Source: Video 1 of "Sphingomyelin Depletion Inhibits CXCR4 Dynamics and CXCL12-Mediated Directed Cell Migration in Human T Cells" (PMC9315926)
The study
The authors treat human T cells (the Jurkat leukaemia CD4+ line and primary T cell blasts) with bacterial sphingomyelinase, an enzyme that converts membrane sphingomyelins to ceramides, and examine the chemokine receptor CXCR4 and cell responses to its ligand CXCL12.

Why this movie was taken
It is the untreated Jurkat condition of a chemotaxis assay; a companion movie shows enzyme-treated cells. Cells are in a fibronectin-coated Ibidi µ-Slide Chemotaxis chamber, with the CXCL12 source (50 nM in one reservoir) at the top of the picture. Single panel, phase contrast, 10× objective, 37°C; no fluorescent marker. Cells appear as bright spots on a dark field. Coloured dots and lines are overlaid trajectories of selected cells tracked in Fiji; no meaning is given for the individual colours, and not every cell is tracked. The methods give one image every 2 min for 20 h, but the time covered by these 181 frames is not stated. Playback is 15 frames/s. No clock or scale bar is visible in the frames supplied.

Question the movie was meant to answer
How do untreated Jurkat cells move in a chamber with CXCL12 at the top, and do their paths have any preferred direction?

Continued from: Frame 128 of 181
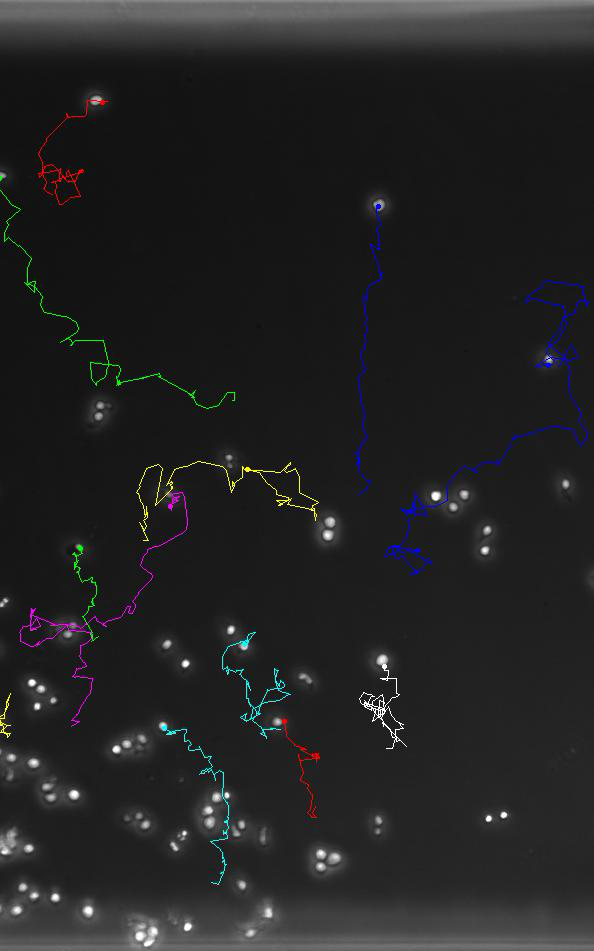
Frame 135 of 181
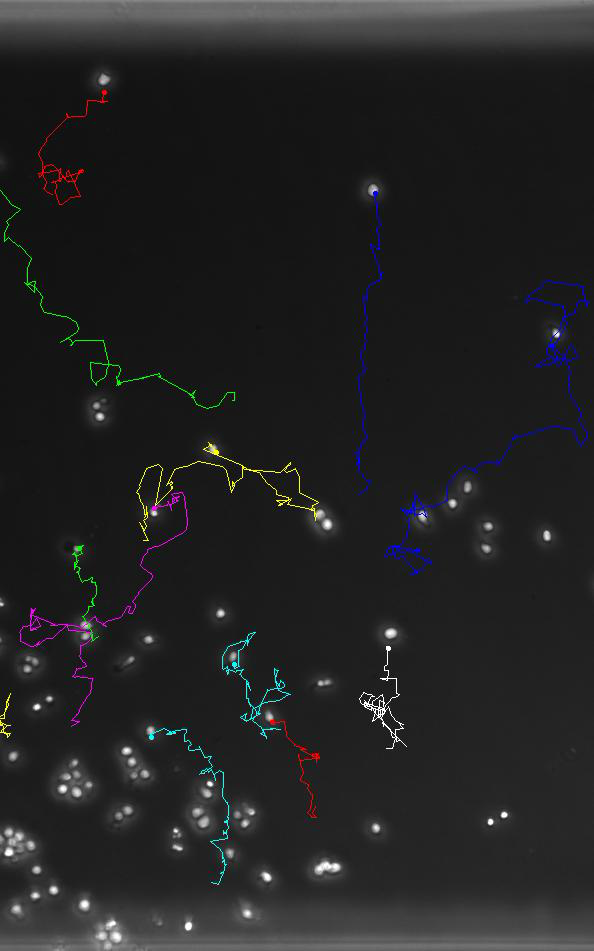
The Jurkat cells' sourceward bias is uneven, with the clump escapee climbing again. After its retreat and dithering, it gains two to three diameters toward CXCL12, so its earlier reversal did not mark a lasting loss of response. The cell nearest the source and a lower single climb two to three diameters, and the steady climber about one. Each probably re-forms an actin front that CXCL12 only biases: other tracked cells slide sideways, and two back off two to three diameters. An untracked single to one side retreats about five diameters while neighbouring paths differ, again unlike flow.

Far from the source, scattered cells converge into a rosette while an adjacent single stays out; cell–cell adhesion probably wins there. Two other singles meet, turn dim and elongated as they overlap, then part sideways, so contact need not hold them. A nearby file swings round almost at a right angle without climbing clearly, whereas a group closer to the source opens into a line.

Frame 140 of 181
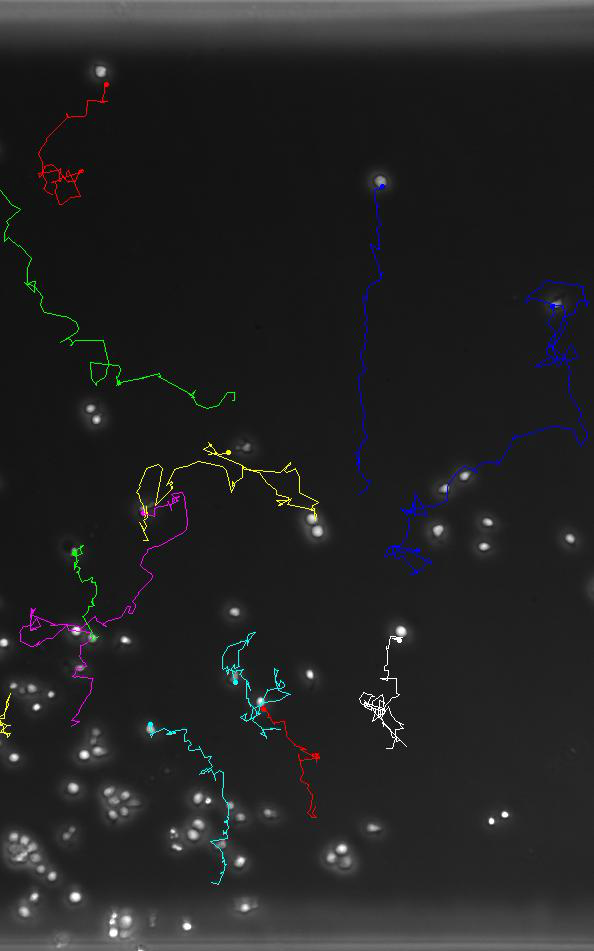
The Jurkat cells keep a modest sourceward bias, with the clump escapee now climbing most clearly. It adds about three diameters toward CXCL12 and ends dim and elongated, so its recovery has lasted, probably behind a re-formed actin front. One lower tracked single gains one to two diameters, while the steady climber and the cell nearest the source advance by less than one. Another tracked cell falls back about two diameters, and one spreads into a dim, lobed form as it runs sideways. Untracked cells also go both ways: one slides about three diameters sideways, while two neighbours move a little sourceward.

Far from the source, the recently formed rosette opens into an arc and then breaks up. Several of its cells leave as a short file on its sourceward side; others stay behind as a single and a dim pair. An adjacent file and another pair then join into a new rosette beside it. Partners are thus exchanged within a few frames, supporting labile adhesion rather than stable aggregates.

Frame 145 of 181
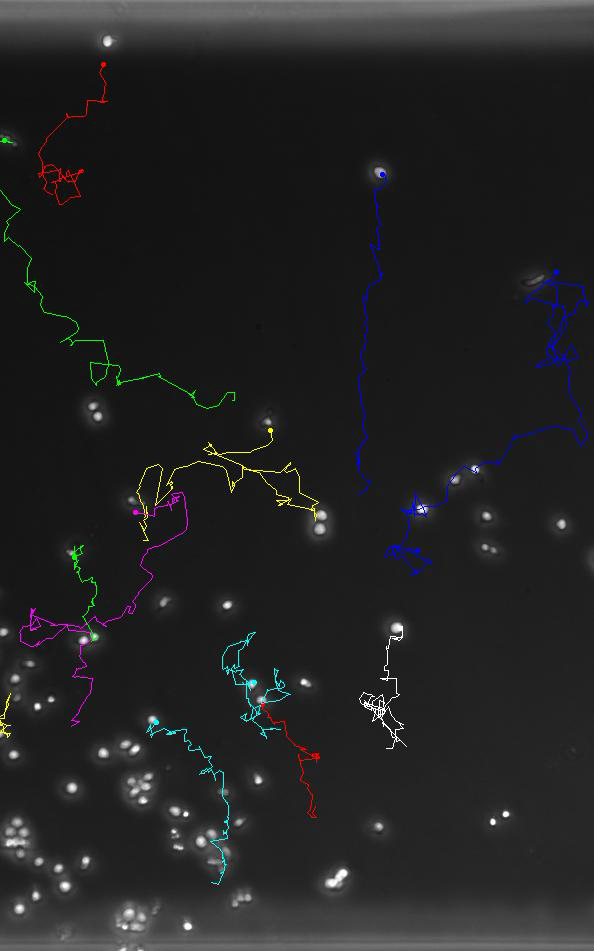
The Jurkat cells' sourceward bias strengthens, with climbs in widely separated cells. The cell nearest the source gains two diameters or more and reaches the reservoir side of the channel, though its marker lags. The clump escapee gains about two, mostly compact, then stretches sideways and dims, perhaps repolarising. A tracked cell nearby in the middle of the channel rises about two while moving sideways. A tracked cell reappears at the field edge, sourceward of where its path left. The steady climber barely advances and several others stall.

An untracked single climbs diagonally, about three diameters each way, switching repeatedly between compact and dim forms without losing its heading. Its polarity therefore outlasts its shape cycles, so rounding need not mean repolarisation.

The new rosette holds together while shifting mainly sideways and slightly sourceward, and a neighbouring trio keeps swinging round. A lower group lines up while slipping away from the source, again unlike common flow.

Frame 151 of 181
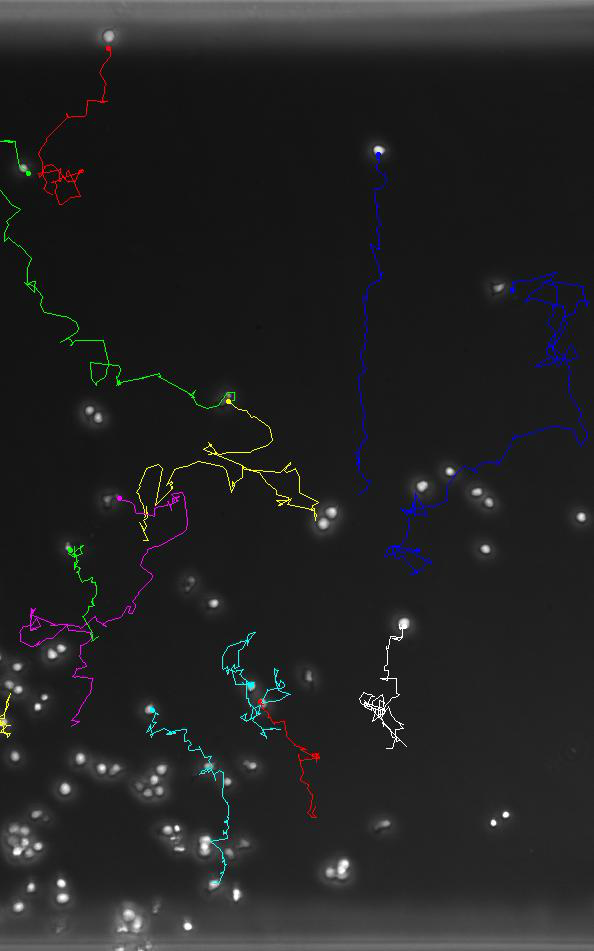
The sourceward bias weakens again as several Jurkat cells turn across the expected gradient. The steady climber gains nearly two diameters, mostly early on, while the cell nearest the source barely advances at the reservoir side. The clump escapee slides about three diameters sideways and slightly back, so its sideways stretch did precede a new heading. The cell at the field edge drops about two diameters; a mid-channel cell runs diagonally, more sideways than sourceward. Most lower tracked cells stall.

Near the escapee's old path, one untracked cell climbs about two diameters while a close neighbour retreats similarly and pairs with another, opposing movement that fits individual polarity better than flow. Farther down, a single moves diagonally sourceward while alternating between compact and dim, lobed forms, again keeping its heading through shape cycles.

The new rosette stretches into a column, joins neighbours, then splits and regathers smaller beside a short file. Adhesion is probably repeatedly broken by cell traction.

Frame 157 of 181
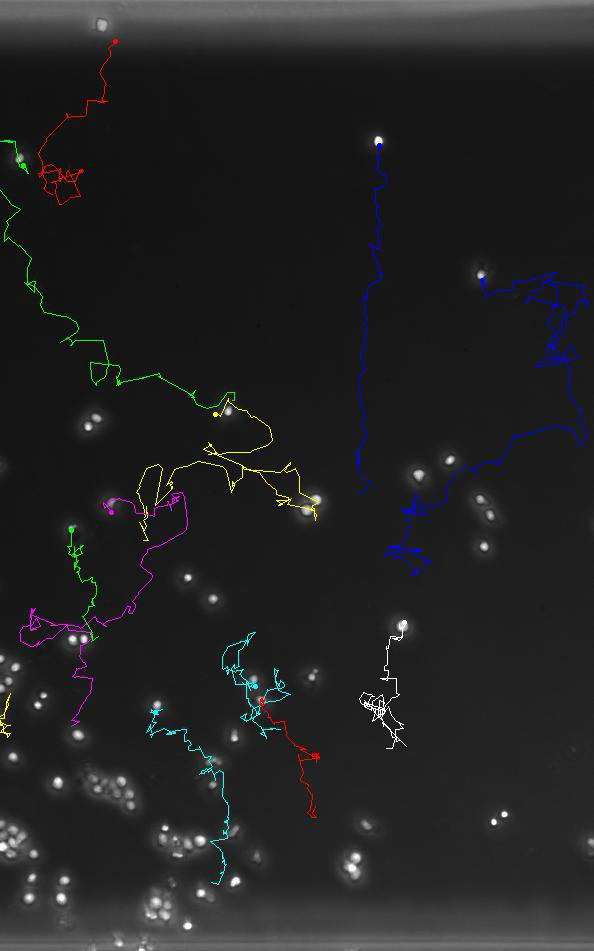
The Jurkat cells' sourceward bias recovers a little, again in small, scattered gains. The steady climber and the cell nearest the source each advance about one diameter, the latter into the reservoir edge with its marker lagging, and a long-stalled tracked cell in the mid-left of the channel climbs nearly two. The clump escapee keeps sliding sideways, then turns sourceward at the end, probably as its actin front shifts. The mid-channel cell backs off about a diameter, and most lower tracked cells stall.

Far from the source, a file beside the rosette divides its fate: two cells are absorbed, while the third stays out and climbs about two diameters. Another untracked single climbs two or more, so avoiding neighbours may help cells act on CXCL12. Yet a touching pair travels diagonally sourceward without separating, so adhesion need not prevent migration. The enlarged rosette stretches and regathers, while another slides mainly sideways as a unit.

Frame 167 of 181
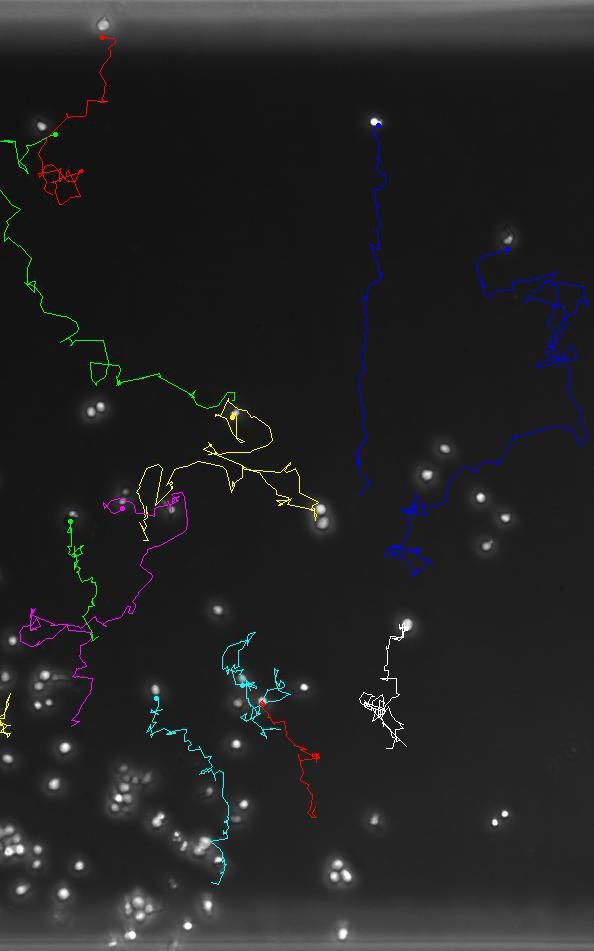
The Jurkat cells' sourceward bias strengthens, shared by a few well-separated movers. The clump escapee, which had begun to turn, gains about three diameters toward CXCL12 while curving sideways and ends dim, so its new heading held. The field-edge cell also recovers, climbing nearly three diameters diagonally, and the steady climber adds nearly two, staying compact. The mid-channel cell retreats about two diameters, then returns, while the cell nearest the source and most lower tracked cells stall. Repolarisation therefore keeps redirecting individuals, with CXCL12 probably favouring sourceward actin fronts.

The largest gain is untracked: a single slides sideways, turns dim and elongated, then climbs about six diameters to the path of a tracked cell. Its former neighbour slips back slightly, arguing against flow.

A lower touching pair moves sideways and back, then meets a second pair; one cell there elongates. The large rosette compacts, then stretches into a column without dispersing, so adhesion still contains much of the crawling locally.

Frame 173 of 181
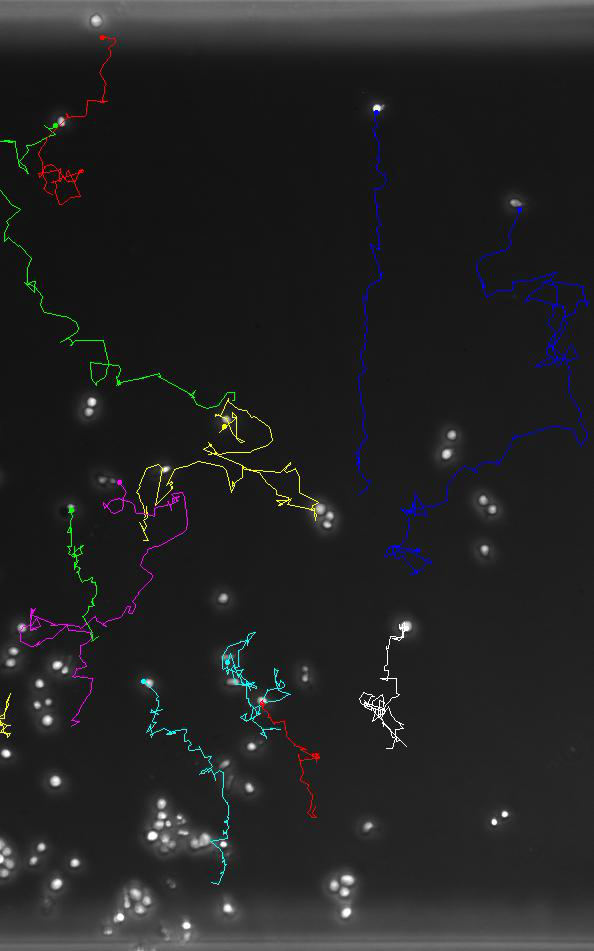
The Jurkat cells keep a modest sourceward bias, led by the clump escapee. It adds about three diameters toward CXCL12, ending compact again, so its polarity has outlasted another shape cycle. The steady climber gains roughly one, as do a few mid-channel tracked cells, and an untracked single beside one of them climbs about four. The field-edge cell slides sideways, the mid-channel cell slips back slightly, and the cell nearest the source barely moves, as expected if CXCR4 only biases where actin fronts form.

The large rosette moves sideways and away from the source toward the neighbouring file. Its upper cells briefly trail behind, then rejoin as all merge into one cluster. Cell–cell adhesion probably outcompetes traction there, so this says little about chemotaxis. Elsewhere, two separate singles come into contact while two others close up and shift sourceward.

An untracked pair, lying on an old stretch of a tracked path, now shows three bodies. Its larger cell stayed single while lengthening over several frames, then gave way to two bodies about half its size. Division therefore fits better than a previously hidden neighbour, and it would show that cells keep cycling beside the migrating ones.

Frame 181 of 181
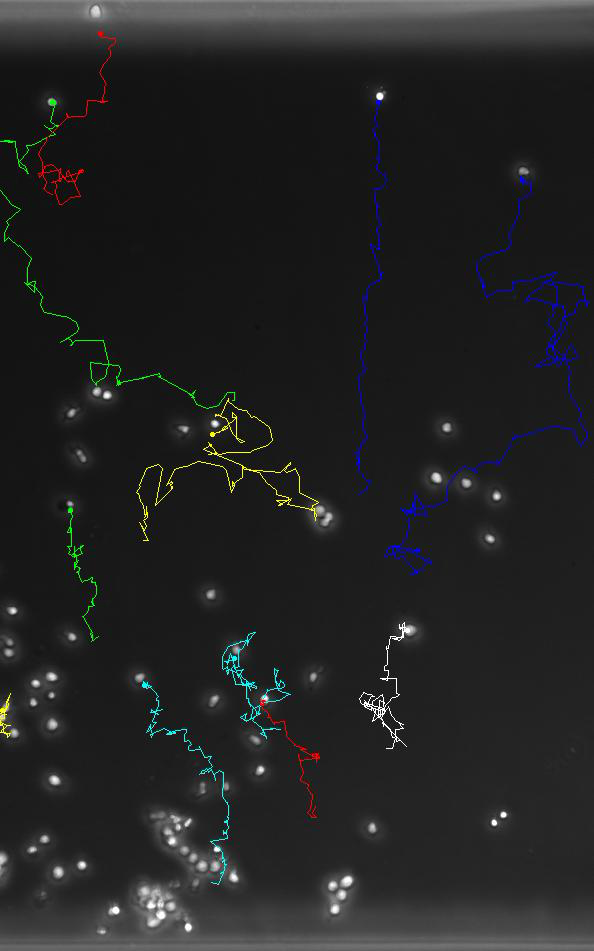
The Jurkat cells end with their sourceward bias intact but uneven. The clump escapee gains about three more diameters toward CXCL12, the field-edge cell, after a pause, climbs nearly two in a quick burst, and the steady climber adds one. An untracked single in mid-channel climbs about four, while the mid-channel tracked cell slips slightly back and most lower tracked cells stall.

Two untracked pairs separate; one freed cell moves away from the source as another moves diagonally sourceward, again unlike flow. The three bodies left by the apparent division stay packed together, often overlapping, as new sisters might. The large cluster stretches toward its former file, whereas the rosette at the far edge grows by gathering neighbours. One tracked path vanishes, but a cell remains near its end, so tracking probably stopped.

Overall, untreated cells travel, and all eleven originally tracked paths favour the CXCL12 side. Untracked cells lean the same way more weakly, by about one and a half diameters per 60 frames with no clear net sideways drift. This is consistent with CXCR4 biasing repeated repolarisation, but an unseen gradient and no CXCL12-free comparison leave the cause unproven.

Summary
Jurkat T cells crawl on fibronectin by repeatedly building and losing an actin-driven front. CXCL12 acting through CXCR4-Gαi probably biases where that front forms. At frame 1 the cells sit mostly far from the source, many compact or touching. By frame 24 they are moving, and most tracked cells lean sourceward. From frames 34 to 75 movement comes in bouts, with pauses, sideways runs and reversals, while one steady climber holds an almost straight heading. A cell escapes the central clump by frame 65, runs sideways, climbs, retreats around frame 119, and climbs again from frame 135. The cell nearest the source stays confined until about frame 102, then reaches the reservoir side by frame 145. Meanwhile pairs, files and rosettes form and break far from the source, and sizeable clusters remain at frame 181. At least three cells appear to divide (frames 32, 79 and 173), each splitting into two bodies of about half its size. If the 2-min interval applies, this spans about 6 h, but the movie does not confirm that.

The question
Mostly answered for direction, not for cause. Untreated Jurkat cells move as a biased, irregular walk. All eleven originally tracked cells end, or were last tracked, nearer the CXCL12 reservoir than they began (compare frames 1, 65, 111, 145 and 181). Gains range from about seven cell diameters to nearly forty, close to half the channel. Untracked cells share the preference more weakly: they drift about one and a half diameters sourceward per 60 frames, with no clear sideways drift, and about 60 path segments gain a diameter or more against 22 that lose one. Rises and falls between single notes rest on few cells and should not be over-read. Opposing moves by neighbours (frames 119 and 151) argue against common flow. In the sphingomyelinase-treated companion movie the same measure is close to zero, so a forward drift is not a fixed feature of the chamber, although that is a single, sparser field. The gradient is unseen and no CXCL12-free control is shown, so chemotaxis is supported but unproven.

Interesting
First, cells differ greatly in persistence: the steady climber's net displacement is about 0.7 of its path length, while the others reach only 0.1 to 0.4. This could reflect different CXCR4 levels or polarity stability. In other work, dense fibronectin made Jurkat paths in a CXCL12 gradient more random (PMC7231302), so local coating is another candidate. The difference is clear, but its cause is a guess. Staining surface CXCR4 after tracking, and comparing uniform CXCL12, would test it.

Second, some cells alternate between compact and dim, elongated forms without losing their heading (frames 145, 151 and 173), so front-rear polarity may outlast rounding. I am moderately sure, since 10× hides small protrusions. Actin and myosin reporters at higher magnification, with myosin inhibition, would show whether an axis persists.

Third, rosettes exchange members and sometimes shift as units, and several cells climb after leaving contacts (frames 65, 102 and 111). Cell–cell adhesion may compete with traction and limit access to the gradient, and division keeps adding new touching pairs. Exchange is clear; the effect on climbing is tentative. Sparser seeding, LFA-1/ICAM-1 blockade and nuclear labels to track every cell would test it.

